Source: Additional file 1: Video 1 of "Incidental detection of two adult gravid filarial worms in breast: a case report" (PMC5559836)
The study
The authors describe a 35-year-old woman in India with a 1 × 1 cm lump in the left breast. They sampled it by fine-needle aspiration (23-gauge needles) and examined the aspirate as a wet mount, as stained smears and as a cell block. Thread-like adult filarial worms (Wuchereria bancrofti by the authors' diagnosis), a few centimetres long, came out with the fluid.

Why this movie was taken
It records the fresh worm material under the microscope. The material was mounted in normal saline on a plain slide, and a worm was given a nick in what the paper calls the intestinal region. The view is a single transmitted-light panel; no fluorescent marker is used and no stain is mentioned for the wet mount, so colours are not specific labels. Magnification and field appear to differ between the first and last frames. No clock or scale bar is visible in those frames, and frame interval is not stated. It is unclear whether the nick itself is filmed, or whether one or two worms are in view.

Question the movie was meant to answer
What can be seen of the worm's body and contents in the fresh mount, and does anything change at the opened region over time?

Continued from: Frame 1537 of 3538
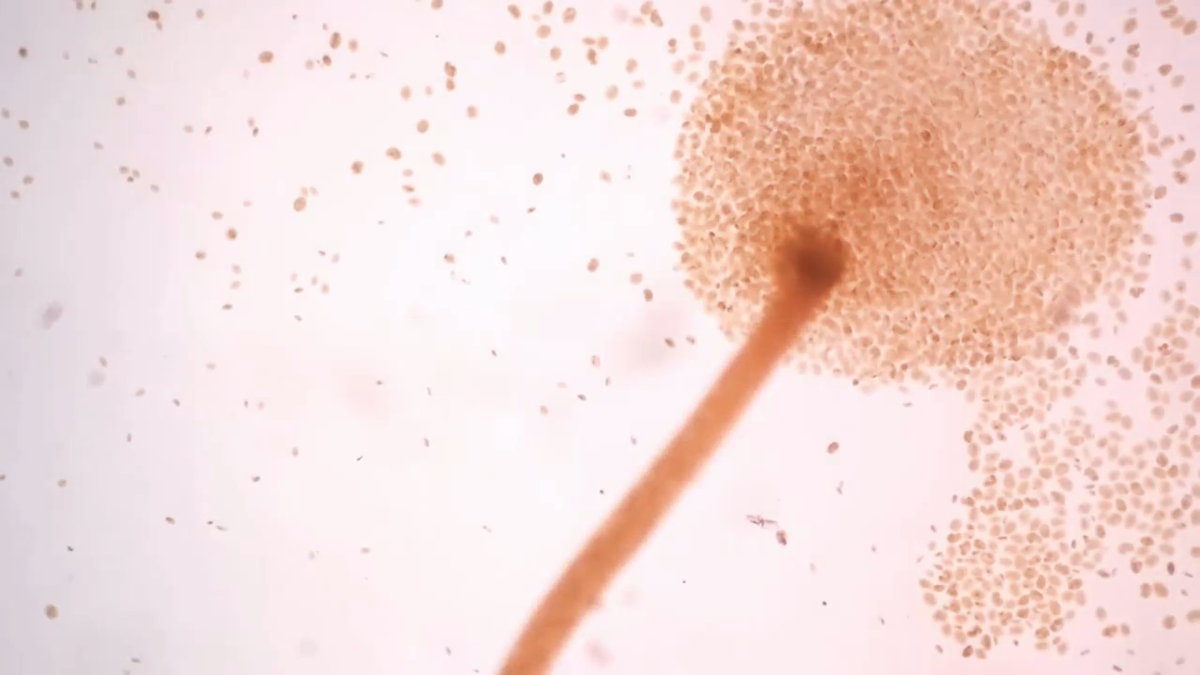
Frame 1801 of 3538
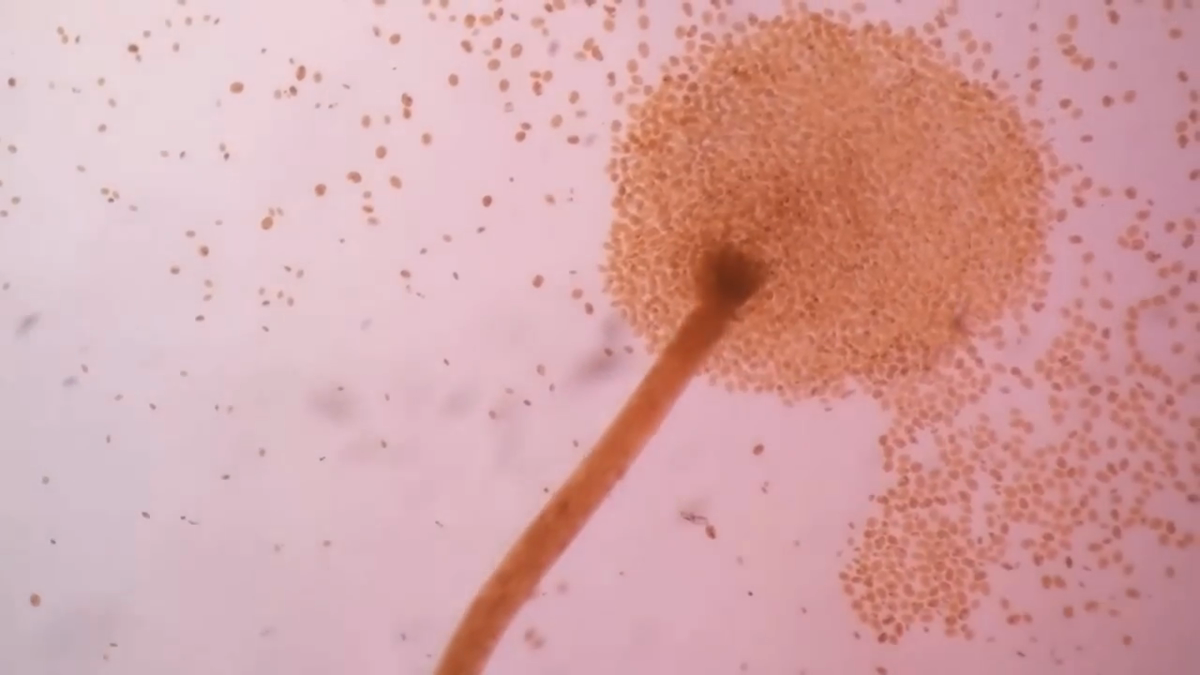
The opened tube is steadily discharging: its packed contents slide along it toward the mouth, and bodies already outside are pushed away from the tip. The mottled filling advances by roughly five body lengths, more than the tube's own width, at about one body length per 50 frames, while lone bodies in the saline stay fixed. Around the mouth the heap spreads outward in a fan. Its margins on the tube side gain about one body length and the far margins much less. Refocusing would not carry the filling one way along the tube, so this is continued release without a burst.

The looser trail keeps its arrangement, so no general current crosses the saline and the trail is probably older material at rest. The dark tip has a ragged, granular fringe, which favours bodies piled at the mouth over a merely tilted tube end. No contraction runs along the tube, so the push probably comes from stored pressure or elastic recoil farther back; muscle acting out of view is not excluded. No swimming microfilaria appears.

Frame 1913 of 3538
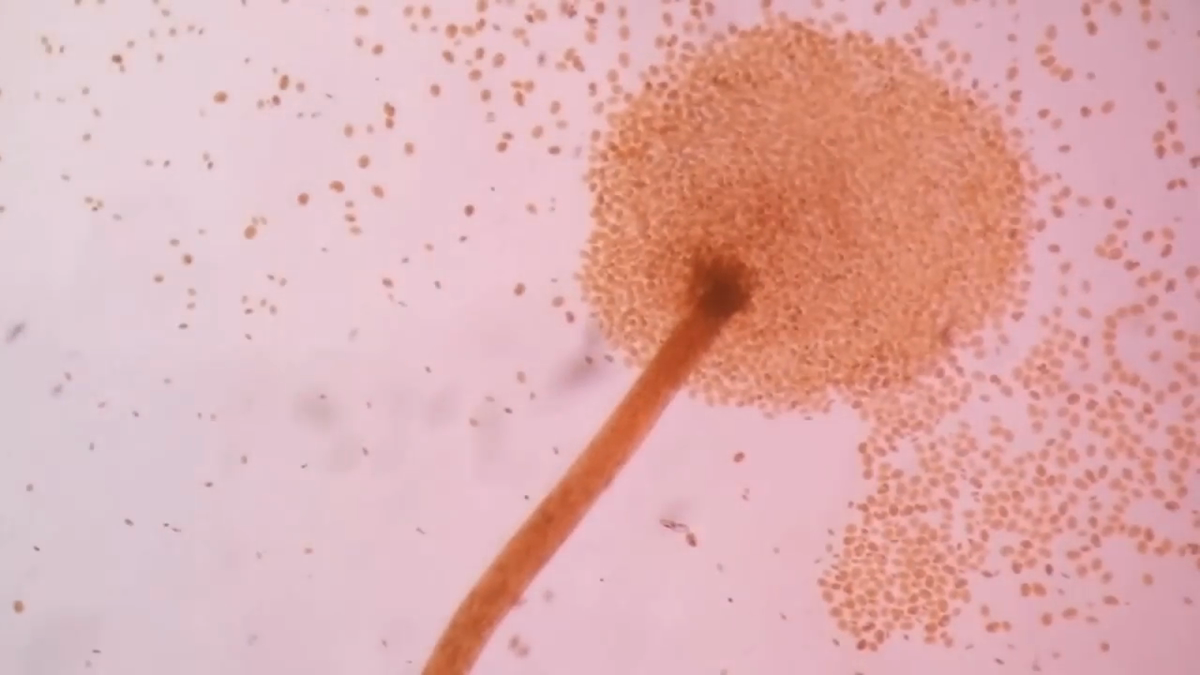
The opened tube keeps discharging, with no new burst. Its dense filling slides another two body lengths or so toward the mouth at much the same pace as before, and the heap responds most near the mouth, where its tube-side margins advance by about half a body length. The margin facing the looser trail edges out by less, and the far margin barely moves. New bodies therefore seem to enter at the mouth and shoulder older ones aside, and the displacement fades across the crowded heap.

The pile at the mouth shows a clumped fringe spreading to one side, as expected where emerging bodies crowd against those already out. It has not plugged the opening, because the filling behind it keeps moving. The tube keeps its width, bend and dense filling, so material from farther back must be replacing what leaves; it is neither visibly collapsing nor contracting. Shed bodies in the trail hold their arrangement, passive and apparently settled, and no swimming microfilaria appears.

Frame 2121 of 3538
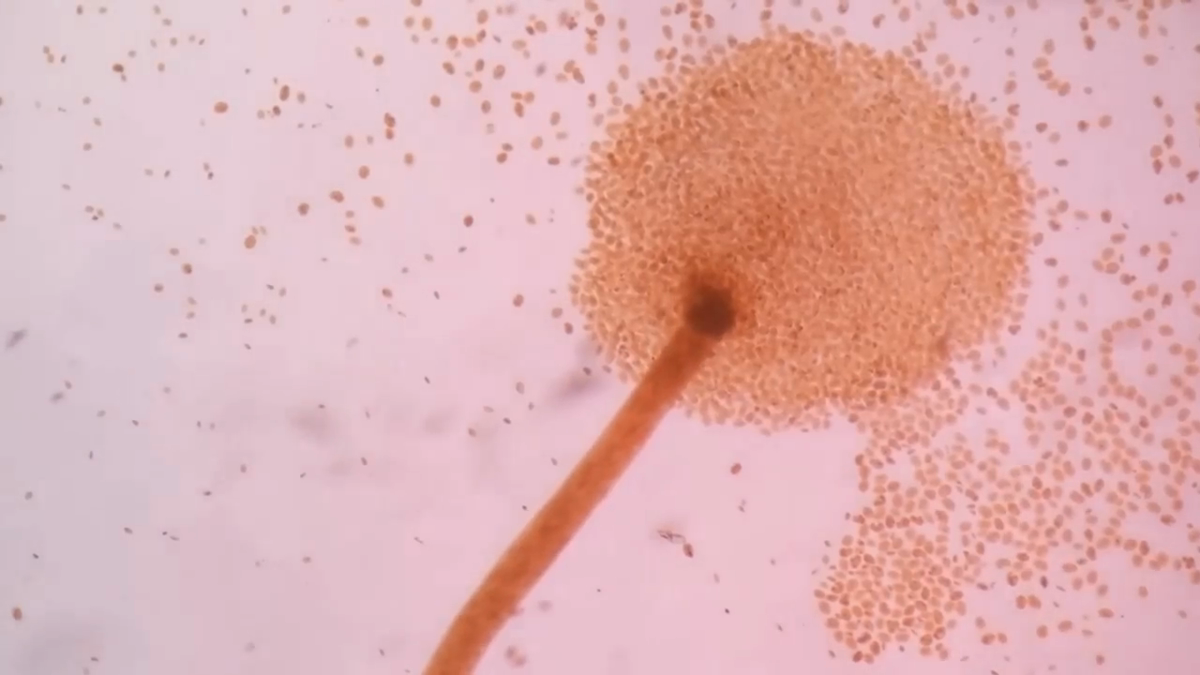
The opened tube continues to discharge, and its mouth gradually backs away from the heap it has shed. Its filling slides roughly four more body lengths toward the mouth, while the dark tip itself retreats along the tube by about one body length. The movements are opposite, so the contents move within the sheath rather than being carried along with it. The heap's margins on the tube side advance by nearly a body length and come close to a lone body that was clear of them; the far margins move less.

The retreat could be recoil as bodies push against those already piled up, or slight shortening of the emptying tube. A passive tug from the worm could also draw the tube back. The tube stays densely filled and shows no contraction wave, so the push on its contents probably comes from farther back. Bodies in the trail and open saline hold their arrangement, so the force is local to the tube and its mouth rather than a general current. No swimming microfilaria appears.

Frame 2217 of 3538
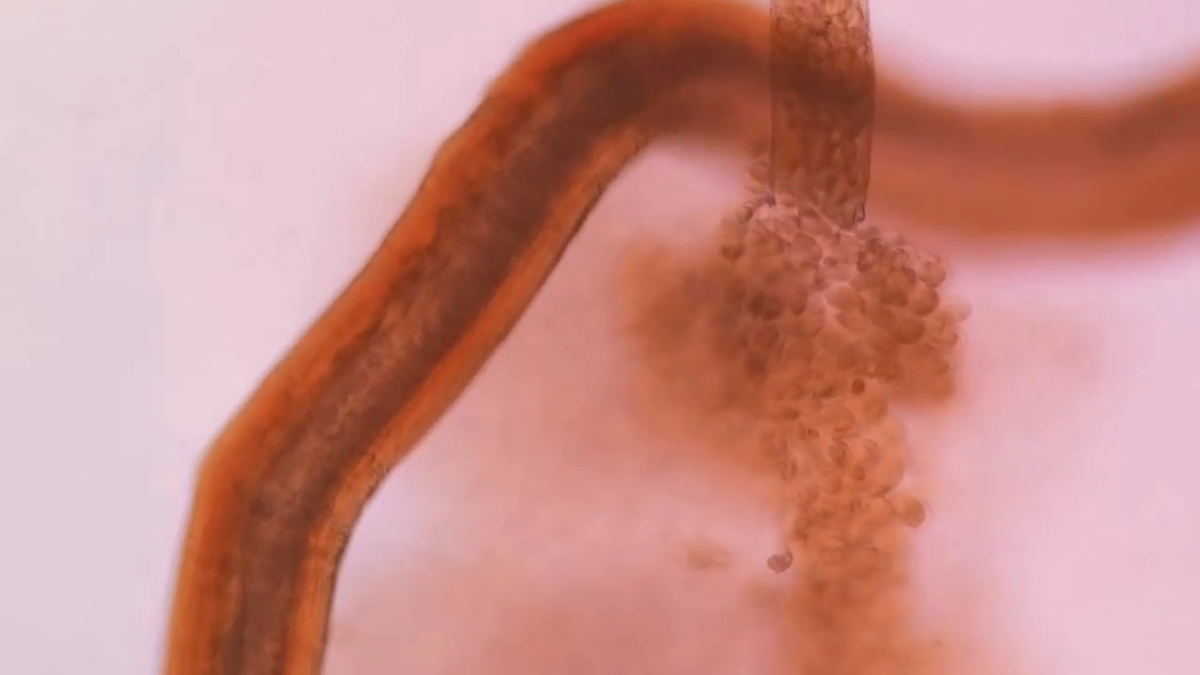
The view cuts to a body loop with an opened tube lying across it, and this tube is actively discharging. Packed bodies stream down inside the sheath toward its mouth, advancing about seven body lengths, nearly two sheath widths, while the sheath's torn corners and the worm stay in place. Beyond the mouth the heap's sharp side is pushed outward and away, so emerging bodies are shouldering older ones aside.

Below the heap, a narrow cord about as wide as the tube keeps its arrangement. It is probably contents that slid out earlier as a plug and held together, through close packing or sticky uterine fluid. Inside the thin sheath, crowded rounded outlines match the shed bodies. Free, separate bodies favour a loaded uterus over most of the ovary, where the germ cells of related *Brugia* are joined to a central rachis (PMC2910707).

The tube is over half as wide as the worm, as expected of a uterus, though it may have flattened once free. The worm keeps a thick wall, probably muscle and hypodermis, around a mottled core. Its fixed kinks show no contraction wave, so muscle in view is not driving the flow.

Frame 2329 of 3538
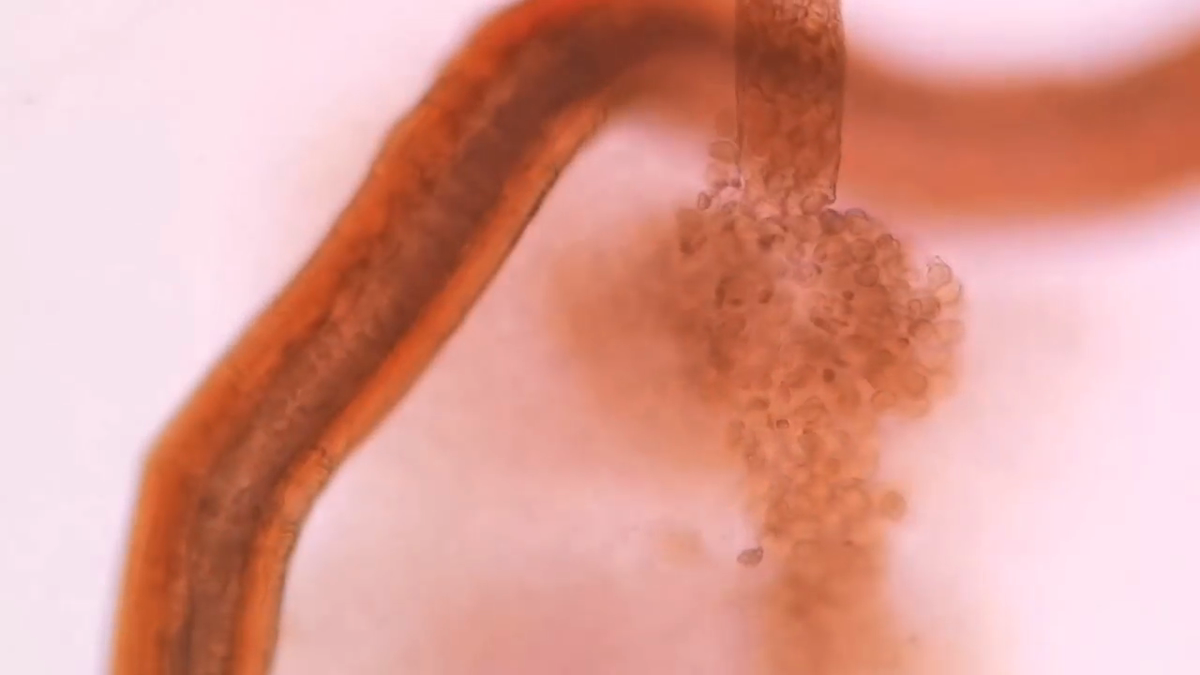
The torn tube goes on discharging at an undiminished pace. Its packed bodies advance about nine body lengths down the sheath and out of the mouth, roughly one every 13 frames, and they quicken toward the opening, as expected where the crowding eases. At the mouth they turn aside: bodies on the sharp side of the heap move outward and away from the sheath, and its edge gains about one body length. This gain is small beside what leaves the sheath, so many bodies probably pile up in depth or sink out of focus, which fits the blurred mass spreading on the opposite side.

The cord keeps its arrangement, so the push stays near the mouth and no general current crosses the saline.

The flow does not visibly reverse, and the sheath narrows nowhere in view. Stored pressure or elastic recoil farther back is therefore likelier than a local squeeze. In *Brugia*, contractile sheath cells do cover the gonad (PMC2910707), so contraction out of view remains possible. The worm remains passive, and fine transverse pleats on the inner side of its kink stay in place, fitting cuticle folded by bending. No microfilaria appears.

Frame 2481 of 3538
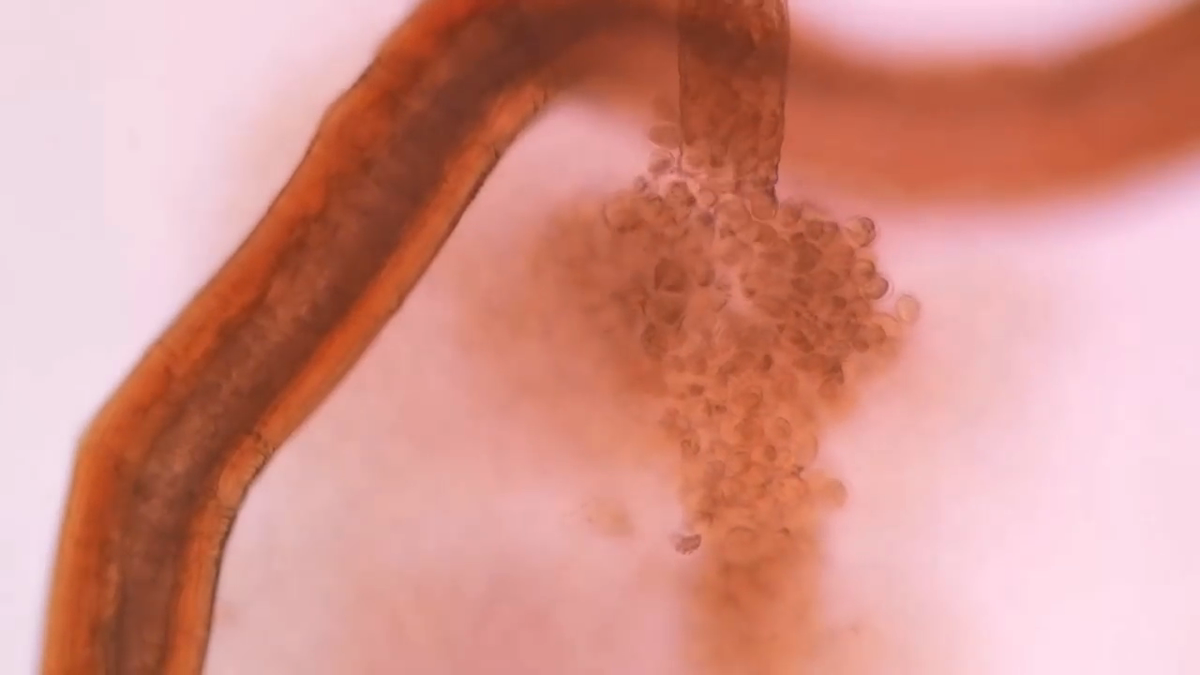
The torn tube is still discharging, only slightly more slowly. Bodies move about ten body lengths down the sheath and emerge at the mouth, and the heap's sharp side is pushed outward and toward the cord's far end; its edge gains roughly one body length. The worm's kink and the lone body beside the cord keep their spacing, so magnification does not explain this.

Below the mouth, a paler gap persists between darker clumps. It lies where the stream leaves the sheath, so it is probably the path along which emerging bodies push older ones aside. The cord beyond stays almost in place, which shows how quickly the push dies out away from the mouth.

The sheath keeps its width while this much material passes through it, so contents from farther back are refilling it. Sharper focus shows many shed bodies as rounded, intact outlines, still without a recognisable coiled larva. The worm's core has a scalloped border that stays fixed, probably where packed organs press against the body wall, and no contraction wave crosses it.

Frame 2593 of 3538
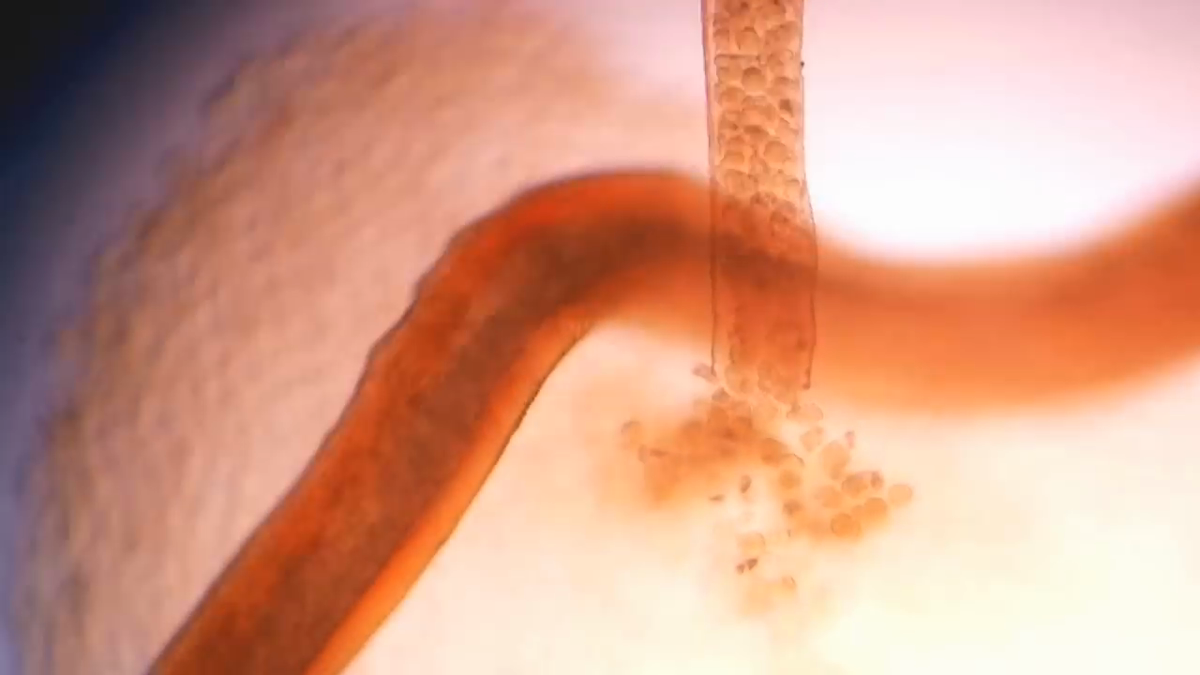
The torn tube is still discharging, but more slowly, and it has lost most of the heap it shed. The heap and cord disappear within a break in filming, marked by a washed-out restart. The tube still crosses the worm loop at the same place, so the loose bodies were displaced while the organ stayed put. Saline flow or handling could have swept them away, or they may have settled and spread. A broad, blurred mottled haze now lies around the loop and mouth, probably shed bodies at another depth.

After the break, bodies inside the sheath keep sliding toward the mouth at roughly one body length per 50 frames, about a third of the earlier pace if the filming rate is unchanged. Less stored pressure would explain this. Only a few dozen ovals lie in focus at the mouth and no heap rebuilds over this short stretch.

Inside the thin sheath, pressed, rounded units resemble the free ovals, supporting a loaded uterus. No coiled larva is recognisable, and the worm shows no contraction.

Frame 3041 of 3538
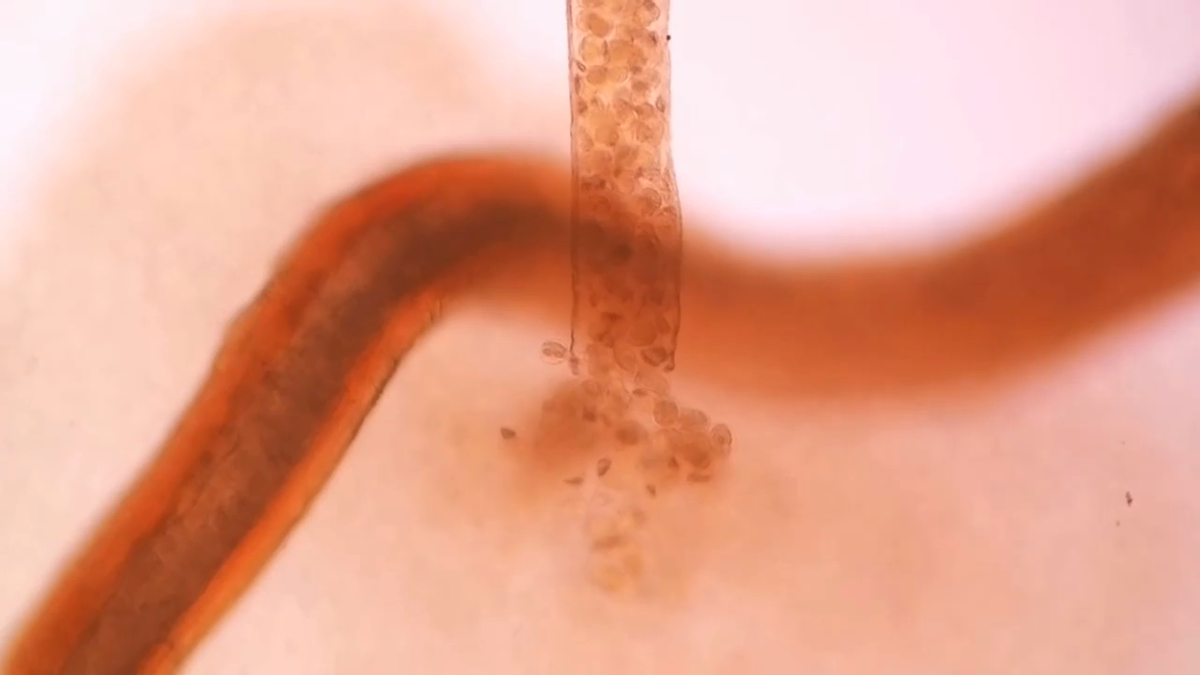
The torn tube keeps discharging. Its packed ovals slide steadily down the sheath by about eight body lengths, roughly two sheath widths, while a speck on the sheath wall and the torn corners stay fixed. Single ovals can be followed emerging past one corner of the mouth. The pace eases a little over the interval, as expected of a slowly spent pressure.

The in-focus spill does not grow in step. Its outlying arm of ovals ends up about two body lengths nearer the mouth, because outer ovals fade from focus while new ones arrive, so this is probably turnover rather than bodies drawn back. The shed ovals may be sinking into the blurred haze beneath. Spindle-shaped bodies below the mouth and a speck in open saline hold their places, so no general current is involved.

The sheath keeps its width and shows no contraction, nor does the worm, so the push probably comes from farther back. Gaps now separate some ovals inside, and some look creased, though refocusing exaggerates this. The ovals still fit ova or early embryos; no coiled larva is recognisable.

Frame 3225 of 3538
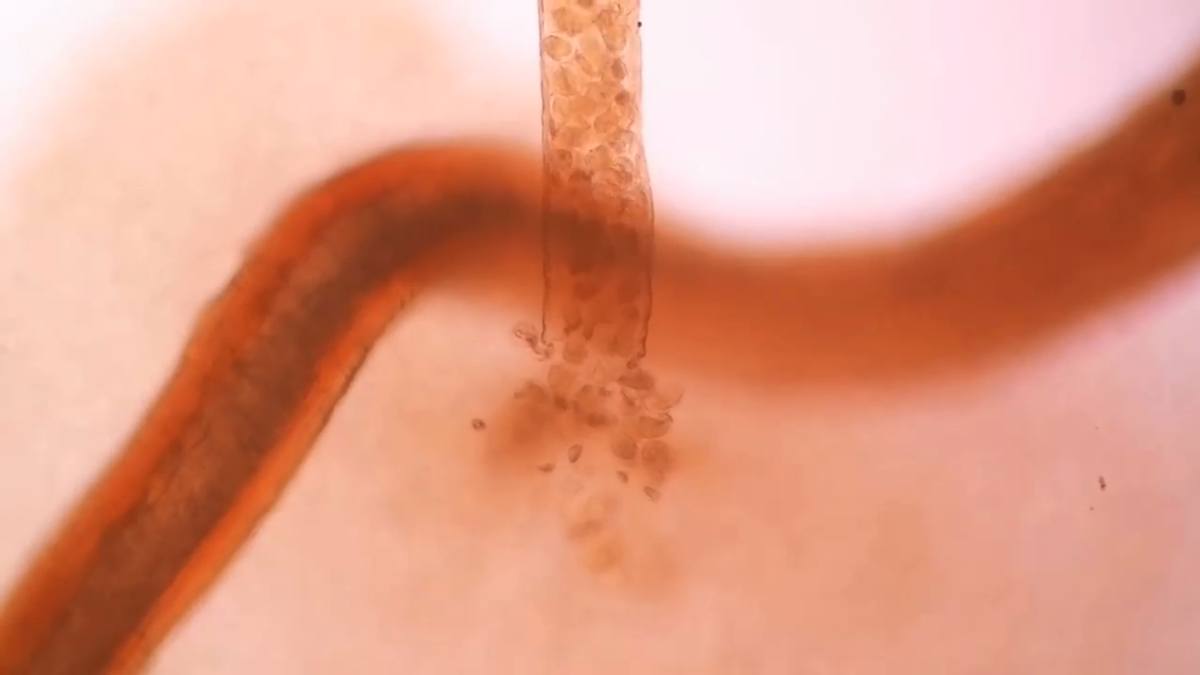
The torn tube continues to discharge, a little more slowly. Its ovals slide about three body lengths toward the mouth, with the wall speck and torn corners as fixed references, and they emerge into the gap between the mouth and the outlying arm. There the arm is rearranged: its ovals come to lie below one corner of the mouth rather than beside it, most likely because fresh arrivals push them on, although ovals passing in and out of focus make single bodies hard to follow.

Most spindles and the speck in open saline hold their spacing to the sheath, so the push is local and no general current is needed. No large heap builds up, which suggests that many shed ovals sink out of focus.

Inside the sheath the pattern of ovals changes because the whole column is travelling, while the wall keeps its width. Neither the sheath nor the worm's scalloped core contracts, so residual pressure or elastic recoil farther back remains the likeliest drive. No coiled larva is recognisable.

